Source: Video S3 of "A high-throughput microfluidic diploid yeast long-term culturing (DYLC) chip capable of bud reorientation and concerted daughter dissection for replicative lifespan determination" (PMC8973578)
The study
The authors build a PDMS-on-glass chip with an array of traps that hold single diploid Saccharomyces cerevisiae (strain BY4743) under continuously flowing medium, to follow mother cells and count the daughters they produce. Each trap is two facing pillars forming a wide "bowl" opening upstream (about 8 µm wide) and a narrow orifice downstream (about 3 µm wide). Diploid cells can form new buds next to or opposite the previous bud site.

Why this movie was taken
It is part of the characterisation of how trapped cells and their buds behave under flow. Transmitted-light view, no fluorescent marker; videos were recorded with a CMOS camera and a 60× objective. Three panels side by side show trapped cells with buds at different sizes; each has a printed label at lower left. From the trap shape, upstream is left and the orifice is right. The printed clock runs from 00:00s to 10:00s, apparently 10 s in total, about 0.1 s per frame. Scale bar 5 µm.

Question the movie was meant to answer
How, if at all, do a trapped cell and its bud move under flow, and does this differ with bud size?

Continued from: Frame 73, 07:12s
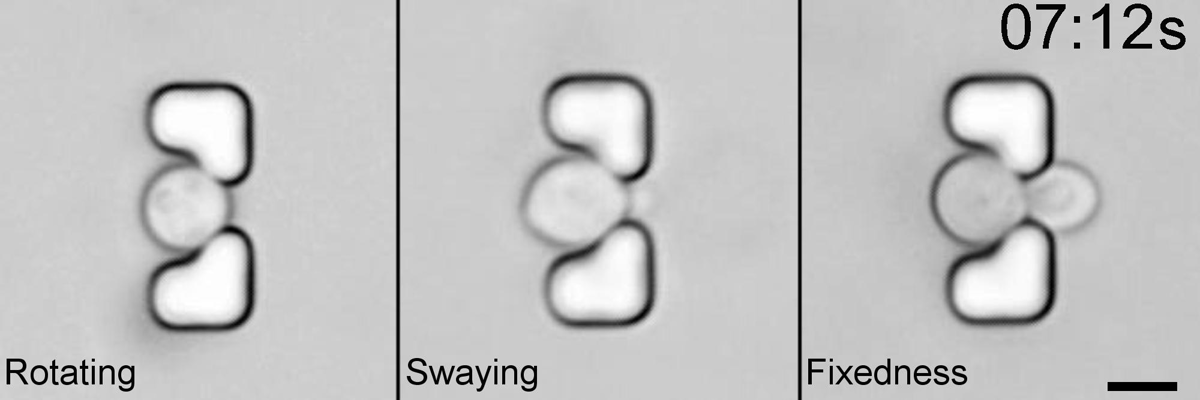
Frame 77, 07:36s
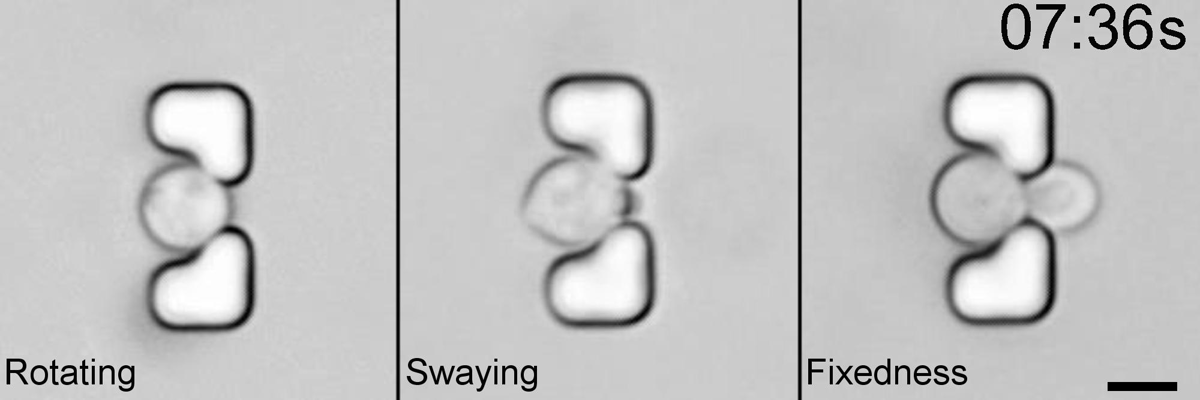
The flow carries the small-budded mother through the same ordered part of her sway seen near 05:00 and 06:00. She is oval with a faint bud at 07:12, round with a grey bud and no clear band at 07:18, pointed upstream with a dark band in the orifice at 07:24, round with a bright bud at 07:30, then pointed again with a stronger band. Similar views have so far returned 0.9 or 1.1 s apart, and a single steady beat of about 4.5 swings per second, or 5.5 in the opposite order, gives both intervals when sampled every 0.1 s. The bud stays at the gap.

The least-budded mother does not keep her schedule: the upstream tip expected at 07:36 is absent. She instead alternates between slightly longer and compact outlines, with dark spots in the compact views. The 0.7 s recurrence was therefore a passing run. Since the earlier three-step order gave way to it and now a two-step alternation follows, her turning rate is probably drifting steadily through values that fit the sampling in different ways.

The large-budded cell remains locked.

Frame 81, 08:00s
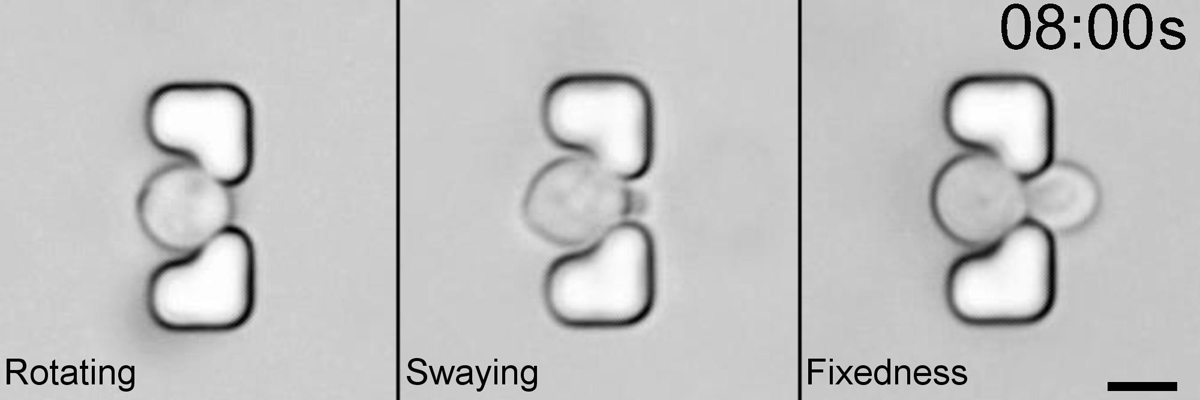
The flow is now driving the least-budded mother in a two-step rhythm instead of her earlier three-step one. She is compact at 07:36, egg-shaped at 07:42, compact at 07:48, egg-shaped at 07:54 and compact again at 08:00, with a faint feature near the orifice in both long views and a dark mark on the upstream side of the compact ones. This extends the alternation that began before 07:36. Her turning has probably drifted until she covers about half a cycle per sample and so returns to nearly the same orientation every 0.2 s. A brief spell of rocking could also alternate, but these views fit the same order seen earlier, with the bud first near the orifice and then near the upstream side, so end-over-end turning is more likely.

The small-budded mother keeps swaying, pointed with a dark band, then round with a bright bud. By 08:00 she is blunter and a grey bud shows beyond the band, 0.9 s after 07:06, as a steady beat would give. Her bud stays at the gap.

The large-budded cell remains locked.

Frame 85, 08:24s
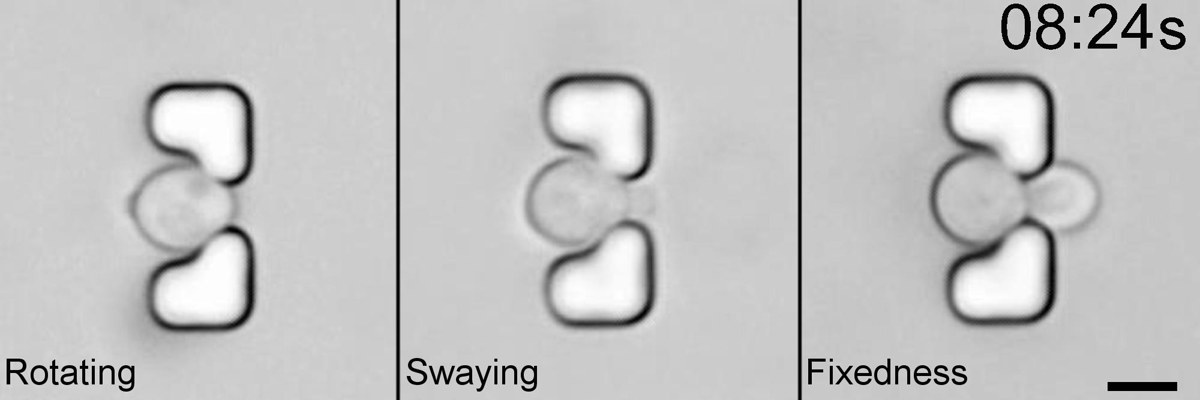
The flow is still turning the least-budded mother in the two-step rhythm, but the views now shift slightly on each return, so her turning is not quite in step with the sampling. The compact views at 08:00, 08:12 and 08:24 show the upstream bump growing into a projecting tip, while she is lengthwise at 08:06 and shorter by 08:18. The tip is probably the tiny bud. The off-centre dark spot beside one pillar appears together with the bump in all three, so it is a separate structure, such as a scar or vacuole. The ring seen nearer the middle of the compact cell at other moments may still be the bud viewed end-on.

The small-budded mother again passes through the late part of her sway series. Her bud goes from grey beyond the band to bright, grey with a weaker band, nearly hidden, then faint grey with no band as she rounds up. The last view comes 1.1 s after its counterpart at 07:18, which is about five swings of the same steady beat. Her bud stays at the orifice.

The large-budded cell remains locked.

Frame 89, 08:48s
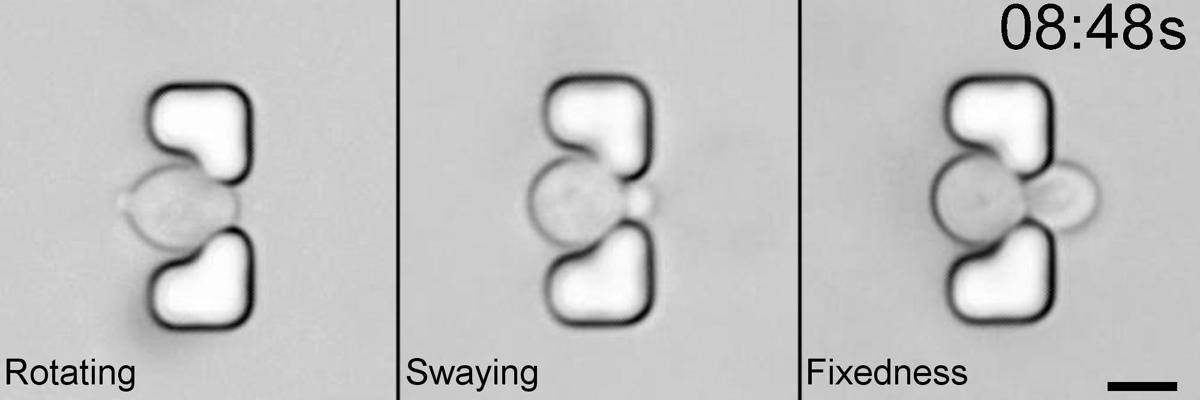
The flow still swings the least-budded mother in the two-step rhythm, but she has slipped far enough against the sampling for the two views to trade places. Every other view, from 08:00 to 08:48, now forms one gradual series: the upstream bump grows into a dark tip at 08:24, then sits as a pale tip on an egg-shaped mother at 08:36 and stands out brighter at 08:48. This supports bump and tip being one tiny bud coming into profile and crossing focus. The views between, lengthwise at 08:06, are now compact with a dark spot. Put in order with earlier views, they make a closed circuit: bud in the orifice, ring on the near face, bump and pale tip upstream, then a plain compact cell with the bud presumably on the far face, and the orifice again. Rocking would retrace its views instead, so full end-over-end turning is the better explanation. The two lengthwise views are not half a cycle apart, so each turn is probably uneven.

The small-budded mother repeats the sway order of 07:18–07:36: faint bud, dark band, pale bud, stronger band, bright bud, always at the orifice. The large-budded cell remains locked.

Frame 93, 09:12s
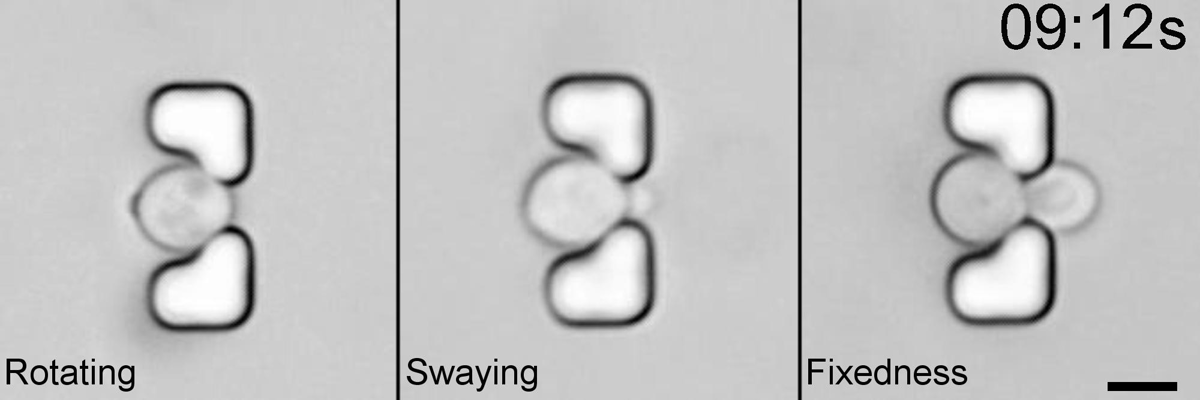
The flow still turns the least-budded mother in her two-step rhythm, but her slow drift of views now runs backwards. From 08:24 to 08:48 her bud went from a dark tip to a bright pale one; the matching views now show it bright at 08:48, fainter at 09:00, then dark at 09:12 on a shorter mother with an off-centre dark spot. She need not have reversed: if her rate has kept drifting the same way as since the start, her step per sample has just crossed half a cycle, so each second view falls slightly short of the last instead of slightly beyond it. The compact views between, with a dark spot or ring, fit her long axis swinging toward the optical axis.

The small-budded mother continues her sway. A grey bud lies beyond the band at 08:54, 0.9 s after 08:00, and again at 09:06 as the band weakens, while the alternate views fade from a bright bud to a faint one on an oval mother. Her bud stays at the orifice.

The large-budded cell remains locked at its neck.

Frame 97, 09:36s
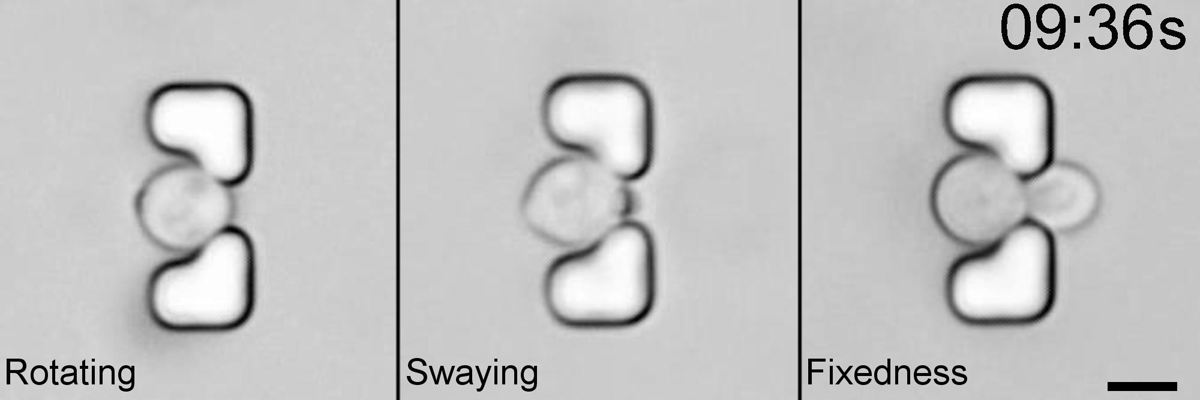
The flow keeps turning the least-budded mother in her two-step rhythm, and the backward drift of her views continues. Her upstream bud shrinks from a dark tip at 09:12 to a smaller bump at 09:24 and a low dark mark at 09:36, with the off-centre spot still present. The views between, at 09:18 and 09:30, are egg-shaped again. This roughly retraces 08:00–08:24, when the bump grew and the alternate view was long, as expected once her step per sample has gone from slightly more than half a cycle to slightly less, or the reverse if she turns the other way. A gradual change in drag or in how she sits on the pillars could shift her rate like this, but neither can be seen.

The small-budded mother repeats her ordered sway: a grey bud without a clear band, then pointed with a dark edge, round with a bright bud, and pointed with a strong band. Her beat has not measurably changed across the movie so far, unlike her neighbour's. Her bud stays at the orifice.

The large-budded cell remains locked.

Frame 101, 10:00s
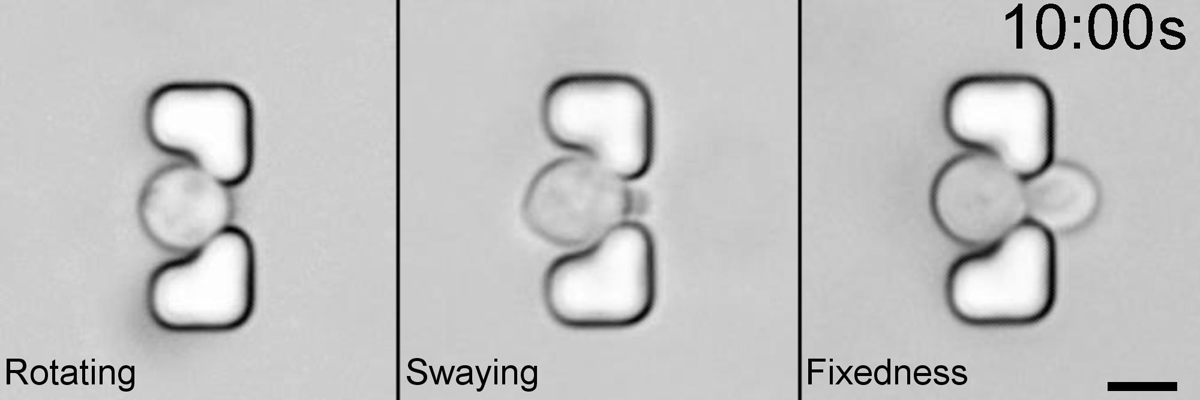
The flow leaves all three cells behaving as they began. The least-budded mother keeps her two-step rhythm, compact at 09:36, 09:48 and 10:00 and egg-shaped between. Her upstream mark has almost gone by 10:00, while a faint orifice feature is clear at 09:54, so the slow backward drift continues. The bud's whole circuit, from orifice across one face to the upstream tip and back unseen, is best explained by full end-over-end turns, although their direction and true rate stay hidden.

The small-budded mother swaps a pointed pose for a round one with a bright bud. By 10:00 she is blunter, with a grey bud beyond a weaker band, again near the one-second recurrence. Her views form a closed loop rather than retracing, so her sway is probably a wobble, with sideways and up-and-down motion out of step, rather than a flat swing.

The large-budded cell stayed locked throughout. The upstream edge moved over about 2.3 µm in the least-budded cell, 0.7 µm in the small-budded one and not measurably in the locked one. In these three cells, mobility falls as the bud grows: a tiny bud cannot catch, a small one sits in the orifice and limits tilting, and one wider than the gap probably anchors its mother through the neck. With one cell per stage, differences in fit or local flow could contribute.

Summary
Flowing medium presses each yeast mother into her trap. Because the walls are stiff, mother and bud probably move as one body, so bud size relative to the roughly 3 µm orifice decides how freely they turn. The motion is mechanical, since ten seconds is too short for appreciable growth.

The least-budded mother turns throughout. She is compact at 00:00, egg-shaped at 02:36 and compact with a central ring at 05:36. Her views fit one closed circuit: a tiny probable bud in the orifice, a ring on her face, a bump and pale tip upstream, then a plain compact cell. Her recurrences of 0.3 s, then 0.7 s, then 0.2 s reflect one gradual change, from about 0.7 to 0.48 cycle per 0.1 s sample (or 0.3 to 0.52 in the opposite sense).

The small-budded mother tilts about the orifice, where her bud stays: round with a bright bud at 02:36, pointed upstream with a dark band at 05:36, and with a grey bud beyond the band at 08:00 and 10:00. Her beat is steady, and her poses form a loop rather than retracing, more a wobble than a flat swing.

The large-budded cell stays locked, its neck between the pillars and its bud beyond them.

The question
The movie largely answers this. It shows three different behaviours: turning with a tiny bud (00:00, 02:36, 05:36), swaying about the orifice with a small bud (02:36, 05:36, 08:00), and no measurable outline movement with a bud wider than the gap (all frames). Mobility falls as the bud grows, consistent with the bud acting first as a limit and then as an anchor. In Video S4 of the same paper, two trapped cells left with small buds move, while two with larger buds stay still, which agrees.

Full end-over-end turns are well supported for the least-budded cell, because rocking would retrace its views and fits them worse. Direction and true rate are not shown, because 0.1 s sampling is too coarse. With one cell per stage and no cell followed as its bud grows, cell shape, trap fit and local flow remain possible causes.

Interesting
1. The small-budded mother keeps one beat for ten seconds, about 4.5 cycles per second, or 5.5 in the opposite order, or a faster rate folded down by sampling; the 0.9 and 1.1 s recurrences both follow from it. I am confident of the steadiness and the loop, not of the true rate. High-speed imaging at several flow rates, including stopped flow, would test it.

2. The least-budded mother's rate drifts by roughly 2 cycles per second over the movie, slowing or speeding up depending on the hidden direction. Her late reversal of views (08:00–08:24 against 09:12–09:36) is the sampling crossing half a cycle, not a change of direction. Drag or contact with the pillars may be changing, but nothing shows it. Calcofluor-stained bud scars or a bud-neck marker, tracked quickly in three dimensions, would give direction and show whether the separate dark spot beside the pillar is a scar.

3. The locked cell's neck probably carries load from drag. Whether this affects septins, wall-stress signalling or daughter separation is speculation. Septin-GFP and a cell-wall-integrity reporter could be compared in locked and free cells over a whole cycle at different flows.

